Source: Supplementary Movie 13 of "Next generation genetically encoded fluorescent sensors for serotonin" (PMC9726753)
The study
The authors build sDarken, a family of serotonin sensors made from the human 5-HT1A receptor and circularly permuted GFP, and test them in cultured cells, brain slices and living mice. The sensor is bright when unbound and dims when it binds serotonin.

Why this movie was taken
It is an example in vivo two-photon recording from cortical layer 2/3 of the prefrontal cortex of a head-fixed, isoflurane-anaesthetised mouse. AAV-Syn-sDarken was injected there and imaged through a cranial window. An electrode in the dorsal raphe delivered electrical stimulation (in the methods: 50 Hz for 1 s, 750 µA, 100 µs pulses, repeated every 20 s). Right: sensor fluorescence in pseudo-colour, with no colour key; warm colours are presumably brighter. Left: a trace, presumably of fluorescence over time, without axis labels; the moving red dashed line appears to mark the current frame and the yellow bar presumably the stimulation. Acquired at 30.3 frames per second; the movie is labelled 8 x speed. No clock or scale bar is printed.

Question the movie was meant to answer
Does sDarken fluorescence in the prefrontal cortex change around electrical stimulation of the dorsal raphe, and if so how, when and where in the field?

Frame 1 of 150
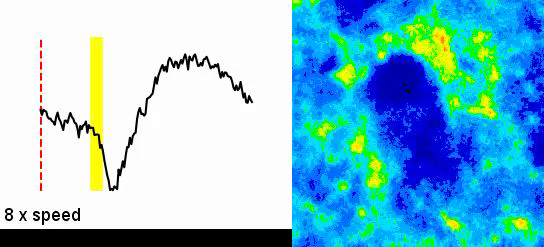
Layer 2/3 of the prefrontal cortex receives long serotonergic axons from the dorsal raphe. In other work, these axons release serotonin largely into the extracellular space, where it diffuses to receptors on nearby cells until transporters clear it. Here neurons carry sDarken, driven by the synapsin promoter. Its 5-HT1A receptor part binds serotonin outside the cell, and the coupled cpGFP dims, so release should appear as a loss of fluorescence and clearance as recovery. The experiment will drive the raphe electrically and ask whether serotonin rises in this distant patch of cortex.

The tissue is now in its pre-stimulus state, with the time cursor ahead of the stimulation bar. Sensor-bearing membranes form a patchy neuropil around a large, elongated region with little signal, probably a blood vessel or an unlabelled cell body, though without a scale bar I can't decide. The brightest patches border this region and probably hold more sensor membrane; one frame cannot separate expression from local serotonin level. The trace, already drawn in full, sags slightly before stimulation, which could be bleaching, drift or changing serotonin tone. It then forecasts a dip starting around the stimulus and a rise above baseline, which simple release and clearance would not fully explain.

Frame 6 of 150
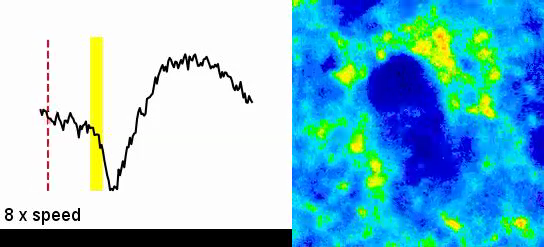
The cortex is still at rest before the raphe stimulus, and the sensor-bearing neuropil does not visibly change. The bright patches beside the low-signal region keep their places and shapes, and the small differences between frames, mostly along its lower border, are no larger than the flicker. The trace is slightly lower at the cursor than at its start, also within its own jitter, so this interval shows no clear serotonin release.

That stability suggests the patchwork mainly reflects how much sDarken membrane each spot contains, because brief local puffs of serotonin should make patches fade and recover. A steady difference in serotonin tone could still contribute. Because sDarken is bright when unbound, the neuropil must keep a pool of free sensor for any release to register as dimming. How much is already occupied by resting serotonin can't be read from this uncalibrated signal.

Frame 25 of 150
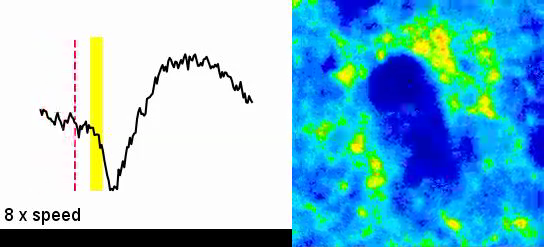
The prefrontal cortex is still in its resting state, and the raphe has not yet been driven: the cursor remains short of the stimulation bar. If the bar marks the 1 s train, about 2.6 s of tissue time have passed and more than 1 s is left before the train. The sensor-bearing neuropil keeps the same bright patches, its overall brightness is level, and the low-signal region keeps its outline, so the tissue is hardly moving and no local serotonin release stands out from the flicker.

The trace continues its shallow, jittery decline, too small to see across the neuropil itself. Besides bleaching or drifting serotonin tone, it could be the tail of an earlier response. The train repeats every 20 s, and the plotted trace ends while still falling from its late rise, so the tissue may start each cycle before it has fully settled. That is a guess, but it means the later dip should be judged against this slope, not a flat baseline.

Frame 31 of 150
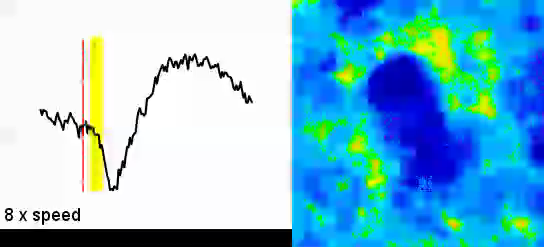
The cortex is still waiting for the raphe stimulus, and no serotonin release stands out in this last stretch of baseline. The sensor-bearing neuropil holds steady until an abrupt, field-wide coarsening in the newest frame. That is compression, not sDarken dimming, since fine detail is lost at once while the bright patches keep their places. The trace dips briefly and partly recovers, all within its earlier jitter, so spontaneous raphe firing, if any, isn't producing a resolvable serotonin transient here.

If the bar is 1 s wide, roughly 0.6 s still remains before the train. Because the slope has nearly levelled before the bar, the steep fall plotted from within it is unlikely to be just continued bleaching or drift. It fits evoked serotonin binding, though a vascular or movement response to stimulation could also contribute.

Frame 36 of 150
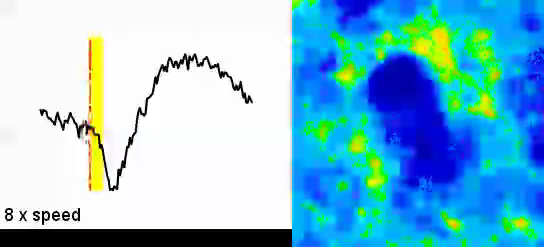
The raphe stimulus is just starting, with the cursor now on the leading edge of the stimulation bar, and the prefrontal neuropil has not yet responded. The bright sensor patches keep their shape and strength. Faint specks beside the low-signal region come and go between frames and are no larger than the flicker, so they are not local serotonin signals. The trace here is nearly level.

No dimming at onset is what a distant, multi-step signal should give: the pulses must fire raphe axons, spikes must travel to the cortex, and released serotonin must build up and bind enough free sDarken. The plotted trace turns down gently, then steepens about halfway through the bar, roughly half a second in if the bar is 1 s. Spikes alone would probably arrive sooner, so serotonin accumulation and sensor kinetics may set much of that lag. A slow vascular response could also lag, so the delay alone doesn't identify serotonin.

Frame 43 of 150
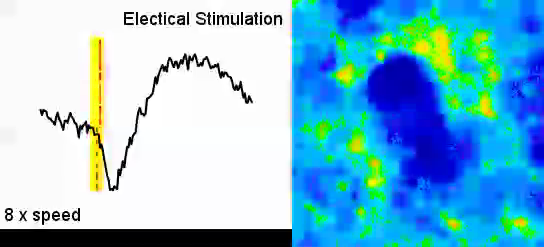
The raphe is now being driven, and the cortical sensor is probably just beginning to bind released serotonin. A stimulation label has come on with the cursor inside the bar, which confirms what the bar marks. The label appears just after the cursor enters the bar, and it is still on with the cursor about three quarters across, so the two do not give quite the same clock. If the bar is the 1 s train, some 35 to 40 pulses have been delivered. The trace falls slowly at first, then faster, and at the cursor it is below its pre-stimulus jitter, about a quarter of the way down the coming dip.

The neuropil is dimming with it: averaged over the field it has just slipped below its baseline scatter by about a fifth of its eventual loss, too little to see in any single patch. No patch leads the others, so I can't place a release site. An accelerating fall suits serotonin accumulating over successive pulses. The low-signal region keeps its width and the patches keep their places, which argues against sideways movement or obvious vessel widening as the cause, though focus drift or blood-flow changes elsewhere remain possible.

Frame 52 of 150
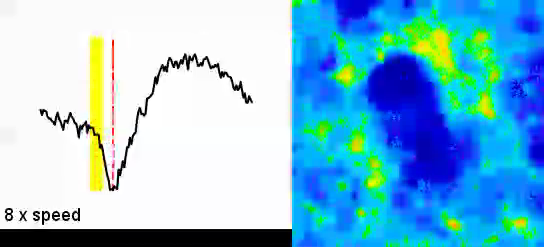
The cortex has reached its greatest loss of sDarken signal, probably when serotonin occupies the most sensor. The raphe train has ended, and if the bar is 1 s, the cursor sits on the trough about 0.7 s later. More than half of the fall comes after the bar, so the acceleration cannot be due only to successive pulses. Serotonin already released may still be spreading and binding, or axons may keep firing briefly. A blood-flow response is the main alternative: in awake mouse somatosensory cortex, plain GFP also dips about 1 s after whisker stimulation (PMC10853926).

The neuropil itself has dimmed. The loss is small but well beyond its baseline scatter, and it is broad: most of the field is darker, most clearly in the sensor-rich patches bordering and beyond the low-signal region, while that region's interior does not darken. With no clear origin or advancing front, this is what diffuse release would give, though a shared optical change would also be broad. The region's outline stays put, so gross movement is unlikely. The flat trough suggests that binding and unbinding briefly balance; it doesn't show that the sensor is saturated.

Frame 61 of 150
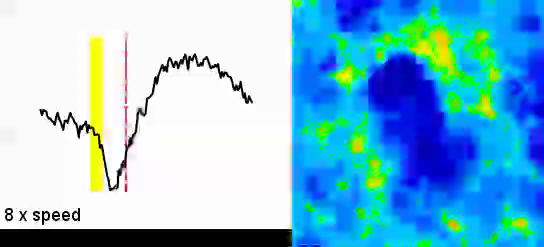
The cortex is now recovering from the dip, probably because released serotonin is spreading out and being taken back up by transporters, so sDarken molecules lose their ligand and brighten again. If the bar is 1 s, the cursor is about 1.7 s past the train, and the trace has regained about half of its loss within about a second of the trough. This reversal rules out bleaching as the main cause of the dip. The climb reflects both clearance and sensor unbinding, and cannot separate them.

The neuropil shows no recovery front. It stays close to its dimmest for most of this stretch and has only begun to brighten overall by the newest frame, so it trails the trace. That lag is probably compression holding old image content rather than biology. The newest frame is also redrawn, which blurs the low-signal region's border, so I read neither local clearance nor vessel movement from it.

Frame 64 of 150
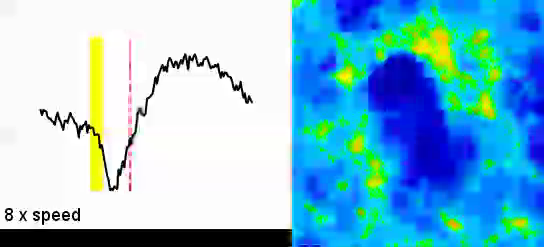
The cortex keeps recovering, probably because serotonin is still leaving sDarken as transporters and diffusion lower its level outside the cells. Only about 0.3 s of tissue time has passed if the bar is 1 s, which puts the cursor about 2 s after the train. The trace climbs from about half to roughly three quarters of its loss regained, so some sensor probably remains bound, if the pre-stimulus level is the right reference.

The neuropil now takes part: averaged over the field it has regained a little under half of its own loss, still behind the trace, probably because of compression. The change is shared rather than led by any patch, as broad clearance should be, though these frames cannot exclude local differences. The patches and the region's outline stay in place, so sideways tissue movement is unlikely to explain the climb; a change in focus or blood flow still could contribute.

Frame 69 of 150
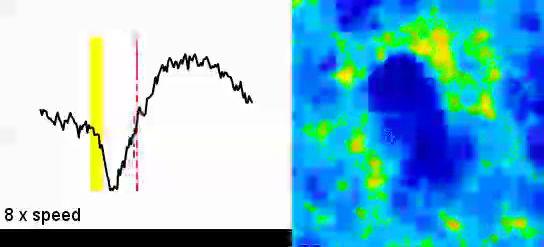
The cortex has now regained its dip, probably because most of the serotonin released by the stimulus has left sDarken. If the bar is 1 s, the cursor is about 2.5 s after the train, and over roughly half a second the trace climbs from three quarters recovered to about its level just before stimulation, still below where it began. Simple clearance should slow as the extra bound sensor runs out, yet the climb eases only slightly here.

One possibility is that resting serotonin had kept some sDarken dim and is now falling too. In other work, 5-HT1A autoreceptors silence raphe neurons after strong release, which could lower that tone; blood-flow or focus changes fit equally well. The neuropil as a whole has regained most of its own loss. A curved line of specks beyond the low-signal region fills in again after thinning at the trough. It has held the same place since before stimulation, so it is probably a sensor-bearing structure brightening with its surroundings, not a separate recovery site.

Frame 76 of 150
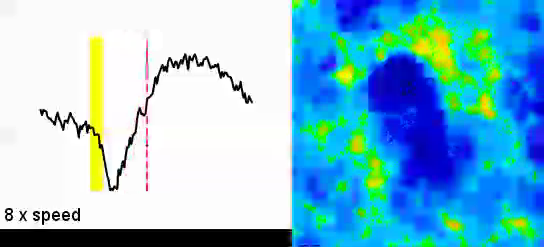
The cortex has now gone past recovery: sDarken fluorescence is above every level it had before stimulation, so clearing the evoked serotonin cannot by itself explain the rise. If the bar is 1 s, the cursor is about 3.3 s after the train. Over roughly 0.75 s the trace climbs from near its pre-stimulus level, pauses briefly around where the recording began, then rises beyond it. The excess over the level just before stimulation is already about 40% of the depth of the dip. The pause might mark a slower process taking over, but it is about as small as the jitter.

For falling resting serotonin to do this, a fair share of sensor must have been occupied at rest. Reduced blood volume or altered focus could also brighten the signal. The neuropil, averaged over the field, has likewise just passed its pre-stimulus brightness, with stable outlines and no leading site. The curved line of specks stays in the same place and shares in the brightening.

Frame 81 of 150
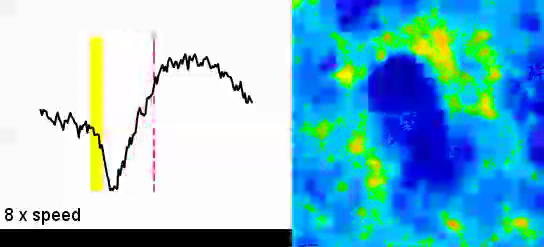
The cortex moves further into its overshoot, and its size now strains a simple serotonin account. If the bar is 1 s, the cursor is about 3.8 s after the train. Over roughly half a second the trace climbs by nearly a third of the dip's depth, taking the excess over the level just before stimulation to about two thirds of that depth. For unbinding alone to produce this, resting serotonin would have had to dim sDarken nearly as much as the stimulus did. Published resting levels depend on the method; voltammetry in mouse hippocampus gives about 34–60 nM (PMC9139485, PMC6499219). Some resting occupancy is therefore possible, but whether it is that large here is unknown.

A slower blood-flow or focus change, or a pH effect on cpGFP, is an equally open explanation, and none is shown here. The climb is uneven but about as steep as the late recovery. The neuropil brightens with the trace across the field, and the low-signal region's outline shows no vessel narrowing.

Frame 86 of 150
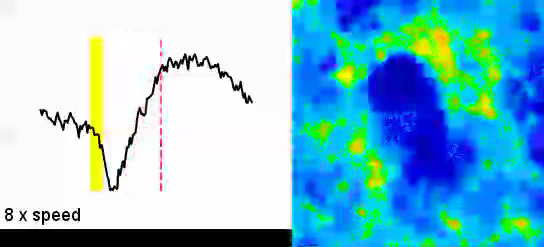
The cortex completes the steep part of its rise: by about 4.3 s after the train, if the bar is 1 s, the excess over the level just before stimulation nearly equals the dip's depth. The trace gains roughly a third of that depth in about half a second, close to its recovery pace, so the idea that the earlier pause marked a slower process taking over is weaker. Recovery and overshoot look like one almost steady ramp, whereas simple serotonin clearance should slow. One shared influence, or overlapping clearance and a non-serotonin change, could produce it. Less blood overhead would brighten the signal. In anaesthetised mice, driving raphe serotonin neurons does lower blood volume in medial prefrontal cortex (PMC6341094). The low-signal region does not visibly narrow here, but in other cortical imaging the occluding vessels usually lie nearer the surface, out of view (PMC12119086).

The neuropil keeps brightening broadly, and the curved line of specks strengthens in its original place. It is probably a real sensor-bearing structure, but since its surroundings brighten too, it doesn't locate the rise.

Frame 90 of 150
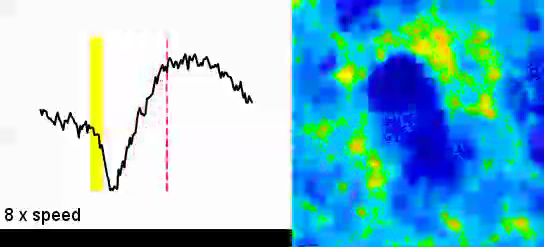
The cortex is now coming off its steep climb and entering a plateau, so whatever has been brightening the tissue is nearly spent or is being balanced by something that dims it. If the bar is 1 s, the cursor is about 4.8 s after the train. Over nearly half a second the trace adds no more than about a tenth of the dip's depth, well below its previous pace, bringing the excess to about the full depth of the dip.

Slowing is what serotonin clearance should show, but here it comes well above the pre-stimulus level, so it marks the end of the overshoot rather than a return to rest. A transient blood-flow, focus or pH change could crest this way, though none is visible. The neuropil as a whole now stands clearly above its pre-stimulus brightness, without one patch leading, and the low-signal region keeps its outline.

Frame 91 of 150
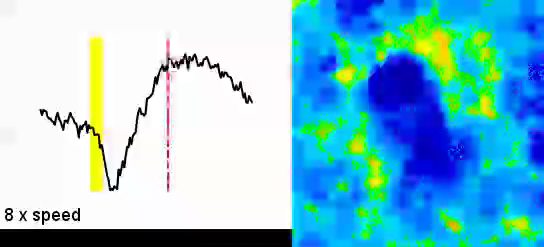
The cortex sits on the early plateau of its overshoot, and its sensor signal does not measurably change. Only about 0.1 s of tissue time passes if the bar is 1 s, leaving the cursor about 5 s after the train, and the trace at this point moves no more than its jitter. Evoked serotonin therefore isn't visibly rising or falling here, and whatever lifts the signal above rest is still acting.

The sudden softening of the neuropil and of the low-signal region's lower half is the compression redraw also seen at frames 31 and 61, so the region's apparently thinner, fainter flank is not evidence of vessel constriction. The redraw also lifts the neuropil's overall brightness a step, probably because the image catches up with a rise the trace already showed. The main warm patches and the curved specks keep their places through it, as sensor-bearing structures should. It doesn't show where the overshoot arises.

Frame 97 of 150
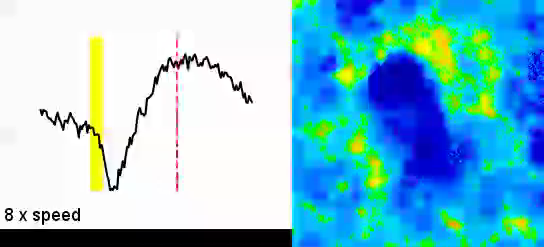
The cortex holds its overshoot, with no net change in sDarken signal. If the bar is 1 s, about 0.7 s passes, putting the cursor roughly 5.5 s after the train, and the trace stays flat within its jitter at about one dip's depth above its pre-stimulus level. The whole neuropil holds its raised brightness too.

A ceiling like this could mean that nearly all the sensor has shed its serotonin, but a balance between opposing slow changes would look the same. The high level already outlasts the brief trough, which suggests a slower process than evoked release and clearance. Blood flow is a fair candidate. Driving raphe serotonin neurons for 20 s in anaesthetised mice lowered prefrontal blood volume (PMC6341094), and less blood would absorb less light. That stimulus was longer and purely serotonergic, so it is only a guide. The low-signal region shows no narrowing, which does not exclude a change in vessels above the imaged plane.

In the neuropil, the curved specks become more continuous toward a bright patch, but detail is refilling after the compression redraw, so I don't read this as local serotonin loss.

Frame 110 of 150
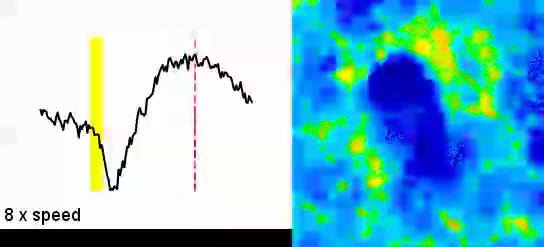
The cortex reaches the top of its overshoot and stays there, so whatever brightens the tissue is now roughly balanced by whatever will return it. If the bar is 1 s, about 1.4 s passes, putting the cursor near 7 s after the train. The trace gains about a tenth of the dip's depth at most, about the size of its jitter, and the field-wide neuropil signal is also at its highest. A crest this late, about 6 s after the trough, again suggests a process slower than evoked serotonin release.

If trains recur every 20 s, the pre-stimulus decline could be the tail of an earlier overshoot. The pre-stimulus level may therefore not be true rest, and the excess above rest is uncertain.

The neuropil's patches and curved specks keep their places, and the specks look fullest here, as fixed sensor-bearing structures would when the whole field is brightest. Speckles inside the low-signal region's flank are compression detail refilling, and its outline still shows no vessel narrowing.

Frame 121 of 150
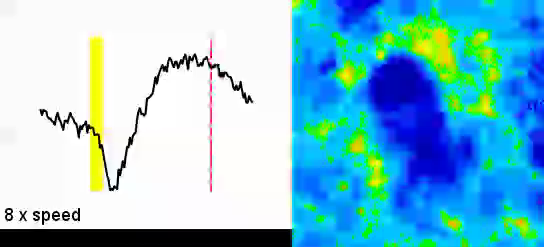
The cortex is just leaving its crest: whatever brightened it is starting to fade, with no new raphe train to cause dimming. If the bar is 1 s, about 1.2 s passes, putting the cursor near 8 s after the train. The trace dips, nearly regains its crest, then drops by about a tenth of the dip's depth, little more than its jitter. The field-wide neuropil signal eases down slightly as well, though part of that coincides with the compression redraw in the newest frame.

So slow a turn, with no stimulus behind it, fits a fading blood-flow, focus or pH change, or resting serotonin tone returning, better than another burst of release. It remains possible, if trains recur every 20 s, that the decline before stimulation was the tail of an overshoot like this one.

The neuropil's patches and curved specks stay put; the weaker patch beyond the low-signal region appears only with the compression redraw, so it isn't local serotonin binding.

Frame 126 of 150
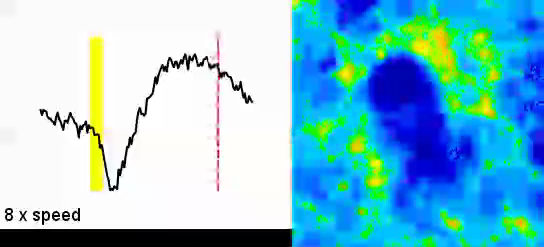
The cortex is still only beginning to leave its overshoot, and its sDarken signal falls by no more than its jitter. If the bar is 1 s, about 0.5 s passes, putting the cursor near 8.6 s after the train. The slow start suggests that whatever brightened the tissue is fading gradually, with no fresh surge of serotonin binding the sensor.

Whether this fade could run on into a pre-stimulus decline depends on the clock. If the bar is 1 s, the whole trace spans about 16 s, leaving roughly 4 s of a 20 s cycle unseen. If instead the stimulation label, shown for fewer frames than the bar covers, marks the 1 s train, the trace spans about 20 s and could be nearly one full cycle. The pre-stimulus sag may therefore be an overshoot tail, bleaching or drift, and this recording cannot choose between them.

The neuropil's brightness, its patches and the low-signal region's outline hold steady; the curved specks stay in place, and the speckling by the region's flank is compression.

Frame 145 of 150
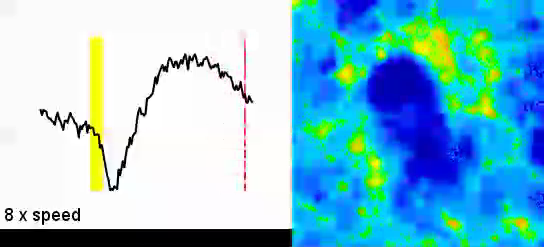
The cortex is now clearly coming down from its overshoot, probably because the slow influence that brightened it is wearing off. If the bar is 1 s, about 2 s pass, putting the cursor near 10.6 s after the train. The trace loses a little under half of the dip's depth, well beyond its jitter, in an uneven ramp. That is several times slower than the evoked dip and has no stimulus behind it, so a new burst of serotonin is unlikely.

The fall has not yet slowed, as a simple exponential relaxation would. A vascular, focus or pH change reversing could follow such a course; so could resting serotonin returning after raphe inhibition. The signal remains about half a dip's depth above its pre-stimulus level, so the cycle is incomplete.

The neuropil dims along with the trace, by a small amount spread over the field and without a leading site, and it too stays above its pre-stimulus brightness. The region's outline shows no clear widening to support vessel dilation.

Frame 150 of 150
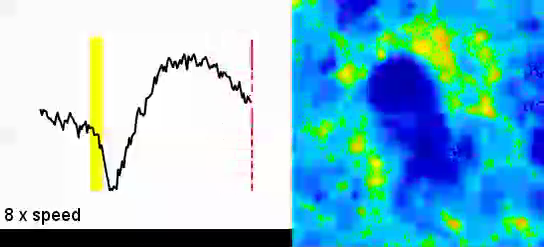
The recording ends with the cortex still above its pre-stimulus level, so whatever brightened the tissue has only partly worn off. If the bar is 1 s, about 0.5 s passes, ending near 11.4 s after the train. The trace loses roughly a tenth of the dip's depth, with a final flick no larger than its jitter, leaving the excess a little under half that depth. The neuropil's patches and the low-signal region's outline hold steady, and the field is still brighter than before stimulation.

Over the whole movie, sDarken dims during and just after raphe stimulation, bottoms out about 0.7 s after the train, recovers by about 2.5 s, then overshoots. The neuropil follows the same course as a small change shared across most of the field. The early, reversible dip fits serotonin release and clearance, but a blood-flow response could add to it; the slow overshoot remains unexplained, with blood flow, focus, pH or falling serotonin tone all possible. No release site stands out, which suits diffuse release but doesn't prove it. A sensor that cannot bind serotonin, tested the same way, would help separate these causes.

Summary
Dorsal raphe axons reach the prefrontal cortex, where they release serotonin. sDarken, carried by cortical neurons, dims as it binds serotonin and brightens as clearance lets it unbind. Times assume the bar is 1 s. For nearly 4 s before stimulation, the neuropil looks stable while the trace sags slightly. During the train the signal starts falling, and most of the loss comes afterwards, with a trough about 0.5–1 s after the train ends. It regains its immediate pre-stimulus level by about 2.5 s, as serotonin clearance would predict. It then climbs past that level, reaches a broad crest about 5–8 s after the train, and declines slowly. At the end, about 11 s after the train, a little under half a dip's depth of excess remains. The neuropil itself follows this course as a small change shared over most of the field. Simple release and clearance could explain the dip but not the overshoot. Patches and the low-signal region keep their places, so sideways movement is unlikely.

The clock is uncertain: the stimulation label is on for 7 frames, while the bar covers about 9. If the label is the 1 s train, all times lengthen by about 30% and the recording spans roughly 20 s, about one stimulation cycle.

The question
The movie answers this partly. Fluorescence changes around stimulation: the trace begins falling by frame 43, bottoms near frame 52, recovers by frame 69, exceeds its pre-stimulus range by frame 76, crests around frames 90–121 and is still elevated at frame 150. The field-averaged colour level tracks the trace closely, trailing it by a few frames during recovery, probably through compression. "Where" is answered only coarsely: about 85% of the field is dimmer at the trough and about 95% brighter at the crest. The dip shows best in sensor-rich patches, and the low-signal region's interior does not follow it. No patch visibly leads, but compression would hide small local differences. In this study's slice movies, added serotonin strongly dims sDarken, and an untreated slice shows no such dip or overshoot. One in vivo cycle without a control fluorophore cannot prove that serotonin causes the change, or give its size in ΔF/F or concentration. The trace touches the plot's lower edge, so its true depth could be clipped.

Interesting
1. The signal overshoots by about one dip's depth (clear in trace and field; cause uncertain). Resting serotonin might fall after autoreceptor inhibition. Blood flow is a strong rival: raphe serotonin stimulation lowers prefrontal blood volume in anaesthetised mice (PMC6341094), and less blood would brighten the tissue. Focus or pH could also contribute. A non-binding sensor, a co-expressed red reference and 5-HT1A autoreceptor block would help separate these.

2. Most of the fall follows the train (fairly sure, if the bar or label marks the train). Serotonin may keep spreading and binding, sensor kinetics may lag, or blood flow may respond. In awake somatosensory cortex, another serotonin sensor dipped and then rose after whisker stimulation, and plain GFP gave a similar dip about 1 s after the stimulus (PMC10853926). Varying train length, blocking serotonin uptake and imaging dye-filled vessels would test this.

3. Warm patches and a curved line of specks persist throughout, thinning at the trough and filling at the crest (sure of the pattern, not its meaning). They probably reflect sensor-rich membrane; the low-signal region could be a vessel or an unlabelled cell body. Vascular dye and a cell marker would identify it. Averaging many trials as fractional change per patch, alongside labelled serotonergic axons, would show whether responses differ locally.

